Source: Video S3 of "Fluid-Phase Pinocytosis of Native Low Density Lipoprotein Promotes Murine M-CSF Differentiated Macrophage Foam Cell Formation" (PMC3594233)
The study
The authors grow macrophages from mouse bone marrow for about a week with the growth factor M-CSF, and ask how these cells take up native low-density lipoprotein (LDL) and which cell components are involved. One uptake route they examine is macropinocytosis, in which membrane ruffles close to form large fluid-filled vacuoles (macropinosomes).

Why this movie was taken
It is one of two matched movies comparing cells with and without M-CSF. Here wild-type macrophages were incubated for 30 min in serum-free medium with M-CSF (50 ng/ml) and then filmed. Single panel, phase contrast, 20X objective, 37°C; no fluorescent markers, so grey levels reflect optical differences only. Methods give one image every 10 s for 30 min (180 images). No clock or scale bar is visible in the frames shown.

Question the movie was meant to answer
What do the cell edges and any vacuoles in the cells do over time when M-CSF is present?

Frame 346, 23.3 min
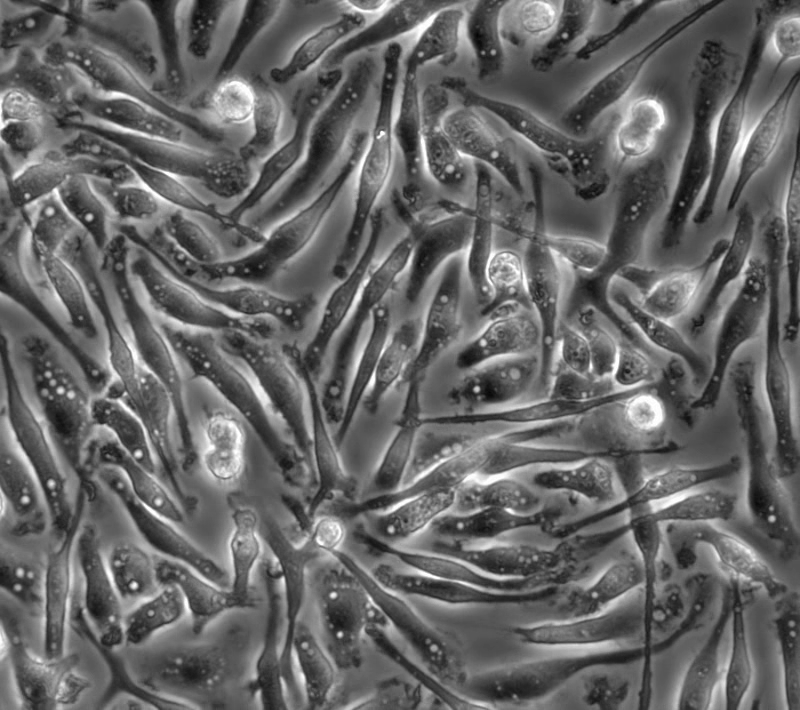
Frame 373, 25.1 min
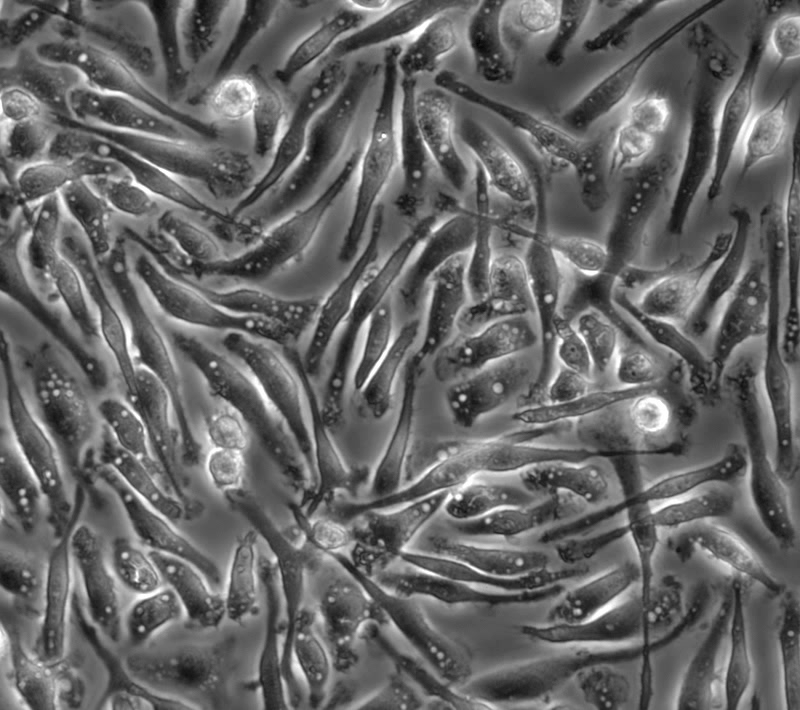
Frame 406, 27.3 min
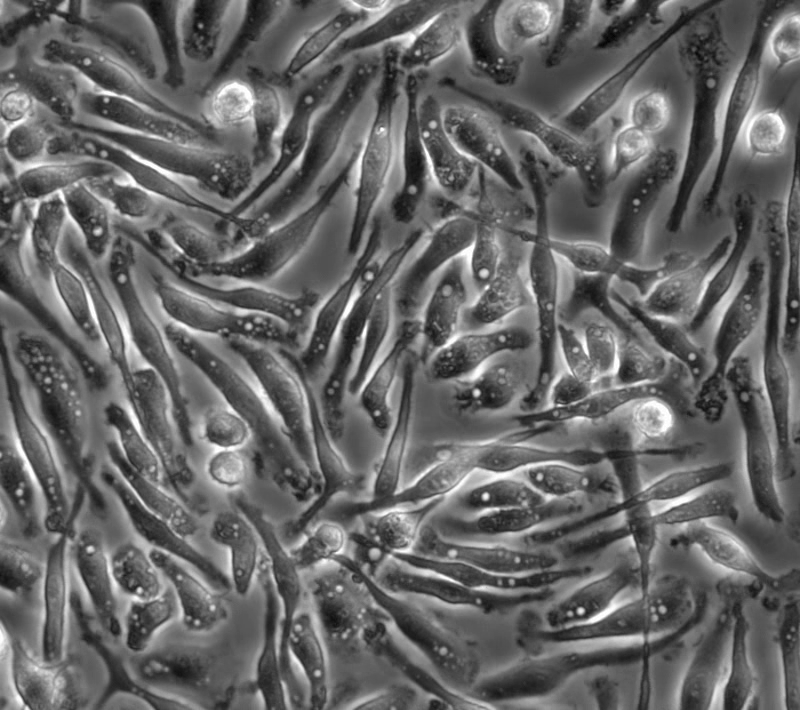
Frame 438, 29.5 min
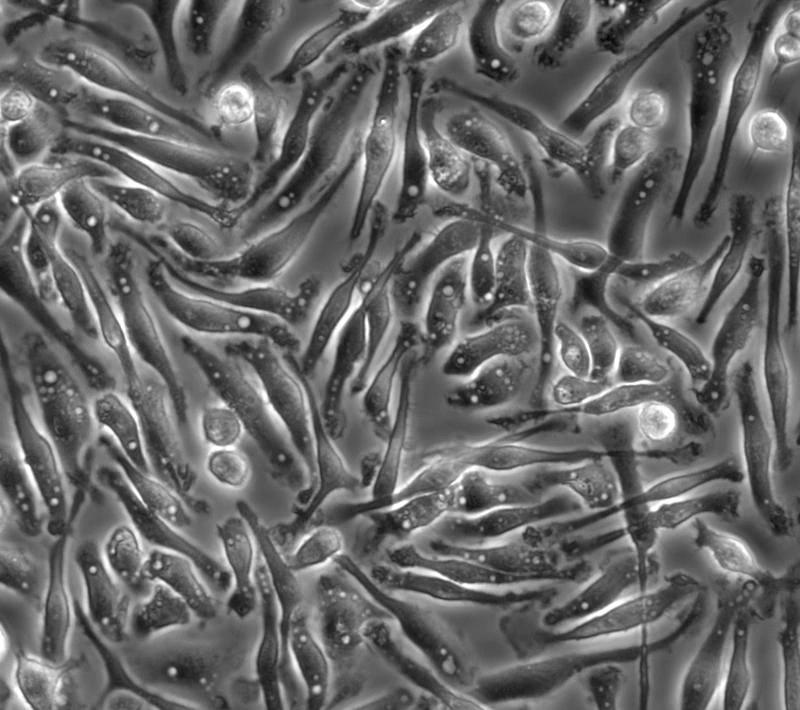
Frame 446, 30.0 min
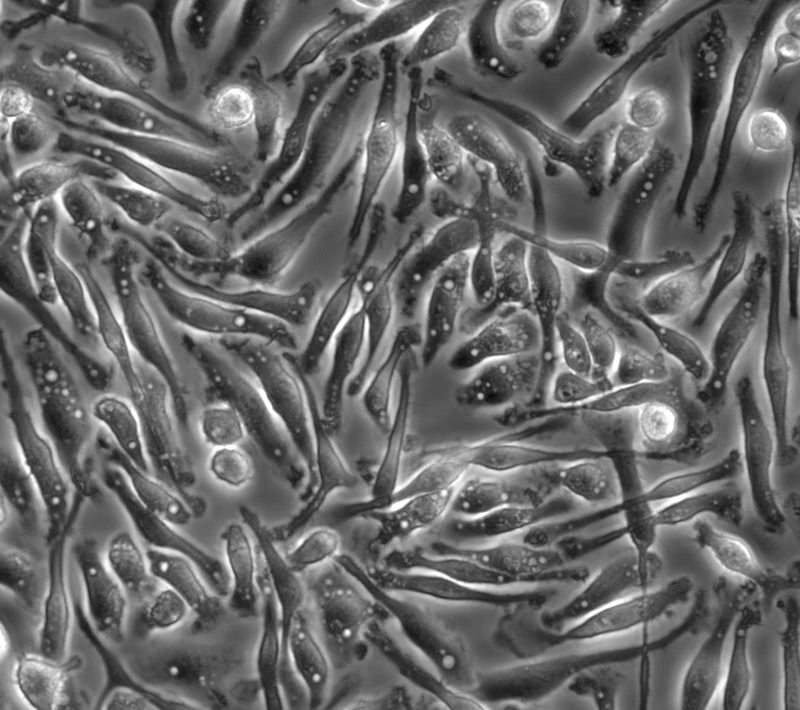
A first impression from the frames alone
A recoiled tail becomes a ruffling front within minutes. Seen: the long tail is drawn in between about 23.3 and 24.0 min. The same end is narrow and quiet at 24.8-25.7 min, dark and pointed by about 26.6 min, ragged by 27.3-28.2 min, and extends a folded process back into the vacated space by 29.1-30.0 min. Inference: tail release may free membrane and lower tension so that Rac-driven ruffling can start at the former rear. Tension is known to influence protrusion in other migrating cells. This would make ruffle sites movable and dependent on mechanics, not fixed at one pole.

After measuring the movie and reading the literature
A snapped-back macrophage arm regrows its ruffles
In one macrophage a long arm snaps back within about ten seconds, sits quiet for about three and a half minutes, and then grows a ragged ruffling tip again; because that tip had also been ragged earlier in the movie, this looks like a ruffling end recovering and not a permanently quiet tail turning into a front.

The decisive test, whether ends that are released later ruffle more than ends that are not, was not made: I have one fast snap, and my detector was too unspecific to count others. Tension and Rac cannot be seen in phase contrast.

The sequence the first reader described is real in this one cell. The file holds 180 true images at a stated 10 s spacing. Between two consecutive images, frames 346 and 348, the arm's tip jumps about 65 pixels toward the body while neighbours stay put. It ends about 110-120 pixels from where it let go. This looks like recoil of a stretched arm; loss of adhesion is inferred.

For about three and a half minutes the shortened end is narrow and smooth. It then darkens, sharpens and becomes a ragged process that advances about 29 pixels back into the empty space. It stays joined to the same cell.

The time before the snap changes the meaning. In many earlier frames the same end carried a dark, ragged tip that came and went. The dark-pixel count averages 97 and then 76, falls to 5-9 in the quiet phase and returns to 138-153. So this end could ruffle without a release, and conversion of a rear into a front is not shown.

Several results speak against a simple dismissal. Just before the snap the tip was thin and its count only 53. The return is stronger than the earlier mean. Random windows reach the same dark counts, and two other indices, frame-to-frame change and local contrast, did not separate quiet from ruffling. The reading therefore leans on direct viewing.

Two other ends in this movie also go from ragged to smooth to ragged, one after a slow retraction. They were chosen by eye, so 3 of 3 is an illustration and not a rate. Among top detector hits in four other movies I saw no comparable snap, which is weak evidence of absence.

On mechanism, the paper reports that a Rac1 inhibitor left macropinocytosis unaffected, and ragged edges persist in that movie. Rac2 is untested. The quiet gap does not fit a prompt trigger.

The passages and two figures examined do not describe tail recoil. Literature was seen only as abstracts: tension limiting second fronts, and abrupt tail retraction and edge activity waves. The likeliest account, about seven in ten, is that a two-ended macrophage loses hold at one end, recoils and rebuilds it. Laser release of many arms, compared with unreleased ends, would settle it.

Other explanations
1. Tail release lowers membrane tension and turns a former rear into a front through Rac (first reader). About 0.12. For: order of events, thin tip just before the snap, stronger return. Against: the end had ruffled earlier and its dark tip had returned without a snap; about 3.5 min of quiet follows; the paper reports macropinocytosis unaffected by the Rac1 inhibitor and dark ragged edges remain in that movie. Tension and Rac2: untested.
2. Delayed boost of ordinary ruffling by freed membrane or actin, no reversal. About 0.12. One snap cannot decide it.
3. Another overlapping cell makes the ragged process. About 0.03. Against: it stays joined to the body.
4. Focus, drift or splice artefact. About 0.02. Against: neighbours stay still across frames 346-348, drift is small.
5. Neighbours: the rounded cell or the large cell beneath pushes or pulls the arm. Could contribute to any of the above; the far end bends round the rounded cell, and a ragged area there exists before and after the snap, ownership unclear.

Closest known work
Opened: only the source paper PMC3594233, in passages. Same: these cells, vigorous ruffling, vacuoles. Differs: no arm recoil or return of ruffling described; what is left over is a description of 1 snap and the recovery after it.
Seen as abstracts only, not opened:
PMC4900667: membrane tension inhibits actin assembly and secondary fronts in neutrophils; here tension is not measured.
PMC7380942: rear Rho/Rac state persists until a wave arrives; signalling is imaged there, not here.
PMC10881163: fibroblasts show abrupt retraction of a narrow trailing edge; later ruffling at that site is not mentioned in the abstract.
PMC6863396: low tension at the rear drives further retraction, the opposite output.
PMC4310286: M-CSF macropinocytosis signalling; no recoil in the abstract.
Retraction-induced spreading of fibroblasts is recalled from memory; searches did not return it. The novelty call is therefore provisional.

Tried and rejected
Frame-to-frame change and local contrast as ruffle indices: neither separates quiet from ruffling. Fixed-band kymograph: shows the earlier ragged tip and slow creep but loses the tip when the cell shifts up. Strict dark-to-bright detector ranked the event low; a looser step detector found it strongly (area 335, second largest), but most hits were ruffles or shape changes, so no event rate or released-versus-unreleased comparison is claimed. One script returned nothing, one failed on import. Different-cell explanation rejected by close image series. Unread figures could not be opened after a check.

